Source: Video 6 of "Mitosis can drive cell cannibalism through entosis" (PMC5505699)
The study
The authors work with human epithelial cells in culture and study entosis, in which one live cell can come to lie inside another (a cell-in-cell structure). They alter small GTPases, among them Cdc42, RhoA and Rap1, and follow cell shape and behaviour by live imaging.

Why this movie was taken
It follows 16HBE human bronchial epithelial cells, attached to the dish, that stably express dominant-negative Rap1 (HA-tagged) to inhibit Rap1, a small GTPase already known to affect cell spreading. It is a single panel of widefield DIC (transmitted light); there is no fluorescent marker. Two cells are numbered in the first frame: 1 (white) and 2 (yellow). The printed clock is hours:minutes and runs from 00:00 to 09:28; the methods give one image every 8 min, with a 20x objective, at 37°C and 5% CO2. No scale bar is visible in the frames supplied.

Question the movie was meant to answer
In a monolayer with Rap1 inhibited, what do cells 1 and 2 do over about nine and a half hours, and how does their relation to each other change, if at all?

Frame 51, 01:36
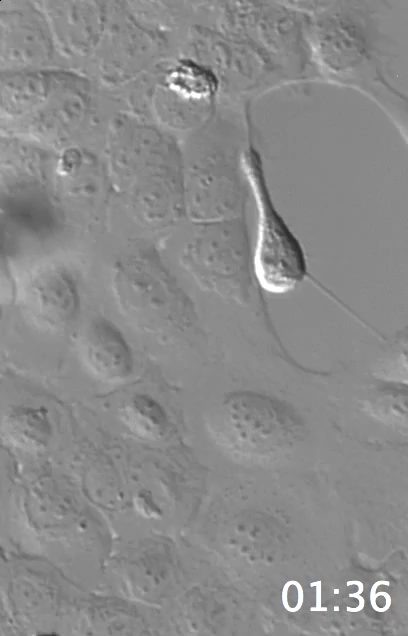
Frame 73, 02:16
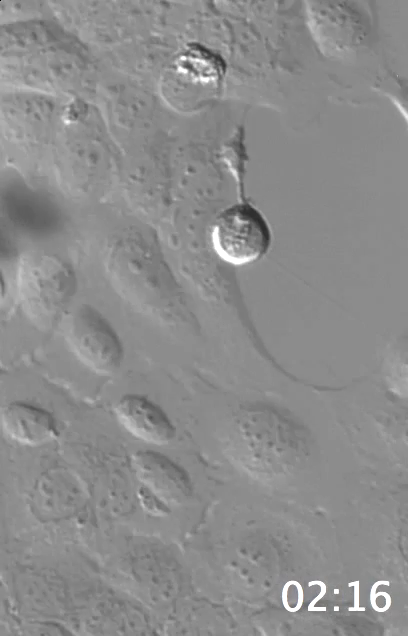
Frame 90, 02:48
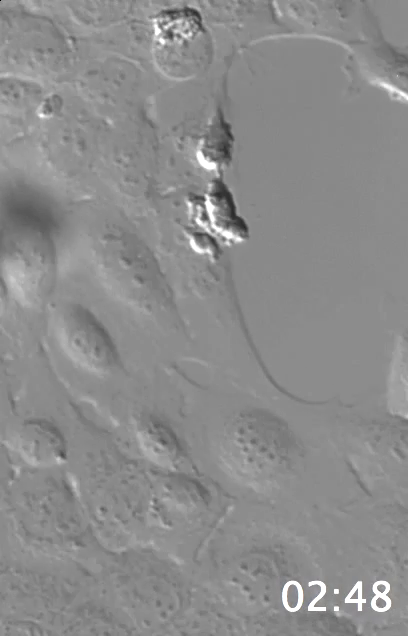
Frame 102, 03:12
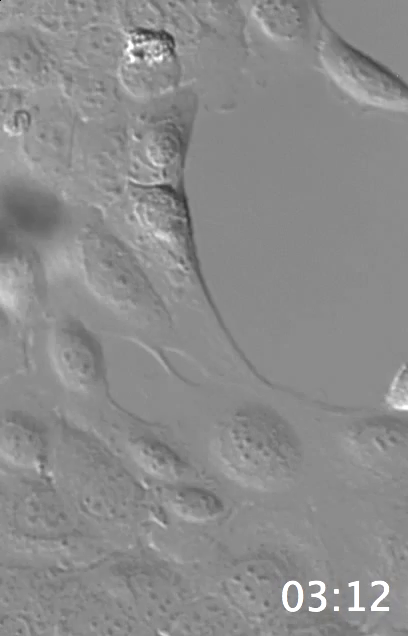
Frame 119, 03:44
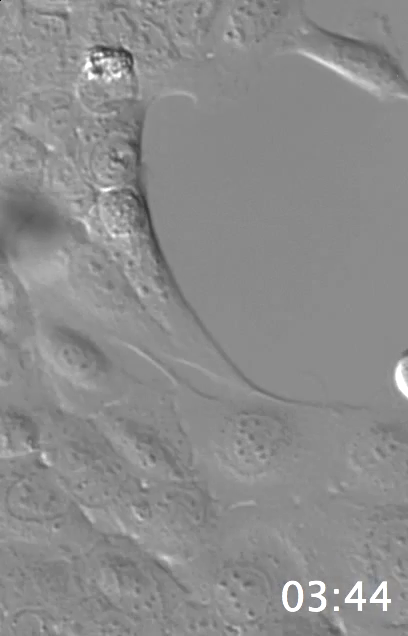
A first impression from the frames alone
The daughter that enters cell 2 may inherit the mother's last foothold on cell 2. Seen: cell 1 rounds but keeps a neck, a ragged lobe and a thin upper tether beside or over cell 2's edge (01:52-02:24). The two daughters then separate along that same axis. The upper one occupies the place of the lobe, and it is this daughter that becomes a round body within cell 2's outline by 03:12-03:28. The lower daughter comes from the rounded end and later respreads. Established: retention fibres and persistent adhesions can orient the spindle. Inference: an uneven contact remnant, perhaps cadherin-rich, could orient the division and also decide which sister is internalised. The sister difference would then be inherited geometry and not chance. The notes treat spindle axis and sister fate separately; this links them. It is one event, and depth is unresolved.

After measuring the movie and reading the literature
Engulfed sister cell lay against its host
In one filmed division the sister cell that formed where the mother had kept a stalk on its neighbour went inside that neighbour, but the other sister also nestled into a different neighbour for over an hour, and in another film the sister nearest the leftover fibre stayed outside, so the stalk is not shown to decide which sister is engulfed.

The tests that would settle the claim cannot be run here: cutting the tether, labelled adhesion and depth, and an unselected set of divisions. The one test that could be run, whether the sister keeping the mother's fibre is the one engulfed, agrees in 1 of 2 other usable movies, and that one is confounded.

When an epithelial cell rounds to divide it often keeps strands attached, and these can guide the division axis. The first reader proposed that such a remnant, lying on the future host, also chose which sister was swallowed.

The picture is real in this one event. Cell 1 keeps a neck, lobe and strand along cell 2's edge for about half an hour. The daughters separate at 85 deg, against about 78 deg for the lobe. The upper stands where the lobe stood and becomes a round body in cell 2. Images are 8 min apart, so about 13 points cover it.

Several details weaken the stronger claim. The lobe is taken into the body before cleavage. A plate-like line was not aligned for a tether-led spindle early on, though DIC shading makes that measure weak. The lower sister was not spared: for over an hour it was ring-outlined in the neighbour below before flattening at the free edge. In Video 7, with labelled DNA, the spindle points near the host nucleus and about 60 deg from the fibre, and the remnant lies nearer the sister that stays outside.

The engulfed sister was nearer the named host in 3 of 3 events, but these movies were chosen to show engulfment. Proximity is not sufficient either: in Video 6 the released sister was as close to its own neighbour (30 px) as the engulfed one was to cell 2 (37 px). Something else, perhaps respreading at the gap, must separate completion from escape. That is inference.

The paper draws this geometry in Fig. 5e without discussing it, shows one-daughter entry for Video 7 in Fig. 6a, reports release of inner cells, and says daughters may enter different hosts. Orientation by fibres and cadherin contacts is established, and unequal sister respreading is known under Ras. No paper found tests which sister enters.

My reading: ordinary division geometry put one sister on each neighbour, and respreading probably helped decide which stayed (about 55%). What is left as new is a single descriptive case. Scoring both sisters in 3D across unselected divisions, against contact and fibre inheritance, would decide it.

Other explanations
1. Tether orients the spindle and decides the sister (first reader): about 10%. Against: lobe taken in before cleavage; early plate-like line not aligned (weak); fibre inheritance matches in only 1 of 2 test movies. Video 7's fibre is thin and off the host, so it refutes a general fibre rule, not a host-foothold rule. For: axis within about 5-15 deg and upper sister at the lobe site, n=1. No adhesion marker or tether cutting exists.

2. Shape or retraction-fibre memory sets the axis; sister fate is otherwise chance: about 20%. For: established orientation by fibres and edge retraction. Against: Video 7's spindle is about 60 deg from its fibre. Chance fate cannot be excluded with 3 events.

3. Unequal freedom to respread alone: about 12%. For: the lower sister escaped on to free substrate. Against: the upper also bordered the gap.

4. Artefact (held frames, drift, lobe not part of cell 1): under 3%. Neck continuous 01:20-02:24; authors outline it as cell 1.

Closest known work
NEAREST: PMC5505699 (source, opened), same event drawn in Fig. 5e; daughters may enter the same or different hosts; no rule for which sister.

PMC4910015 (opened): edge retraction and fibres guide the spindle via caveolin-1/LGN. Same: axis towards the remnant. Differs: matrix adhesion, no host.
PMC7614879 (opened): severed retraction fibres misorient division; Ras sisters respread unequally in 37%. Same: unequal sisters. Differs: no cell-in-cell.
PMC5216124 (opened in part): E-cadherin/LGN contact orients division. Differs: no engulfment.
PMC10104879 (opened in part): mitotic cells weaken matrix and strengthen neighbour adhesion. Differs: no sister fate.
Abstract only: PMC6959978 (telophase correction tracks basal contact), PMC7521479 (spindle memory), PMC9816111 (entosis-like process, Pals1).

LEFT AS NEW: only a descriptive case: the engulfed sister formed at the mother's last contact with the host (n=1), and its sister was ringed by another neighbour and released. Searches in checks found no direct test of which sister enters.

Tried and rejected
DIC structure-tensor plate angles: suggestive only, because of shear bias. Automatic lobe/body separation worked only at 02:08; centres at 01:52 and 02:16 are poor. Drift correction follows real tissue motion, so absolute positions after 02:48 were not used. Distances are hand-placed; with 5 px error the ordering to host and remnant is stable in all three movies (P at least 0.99), but Video 6's other sister is nearer its own neighbour than the engulfed one is to the host in 75% of draws. Dropped: treating proximity as a sufficient rule, and Video 7 as a full refutation. Videos 3 and 8 (both daughters inside) and 2 (entry before or during division) rejected as tests.

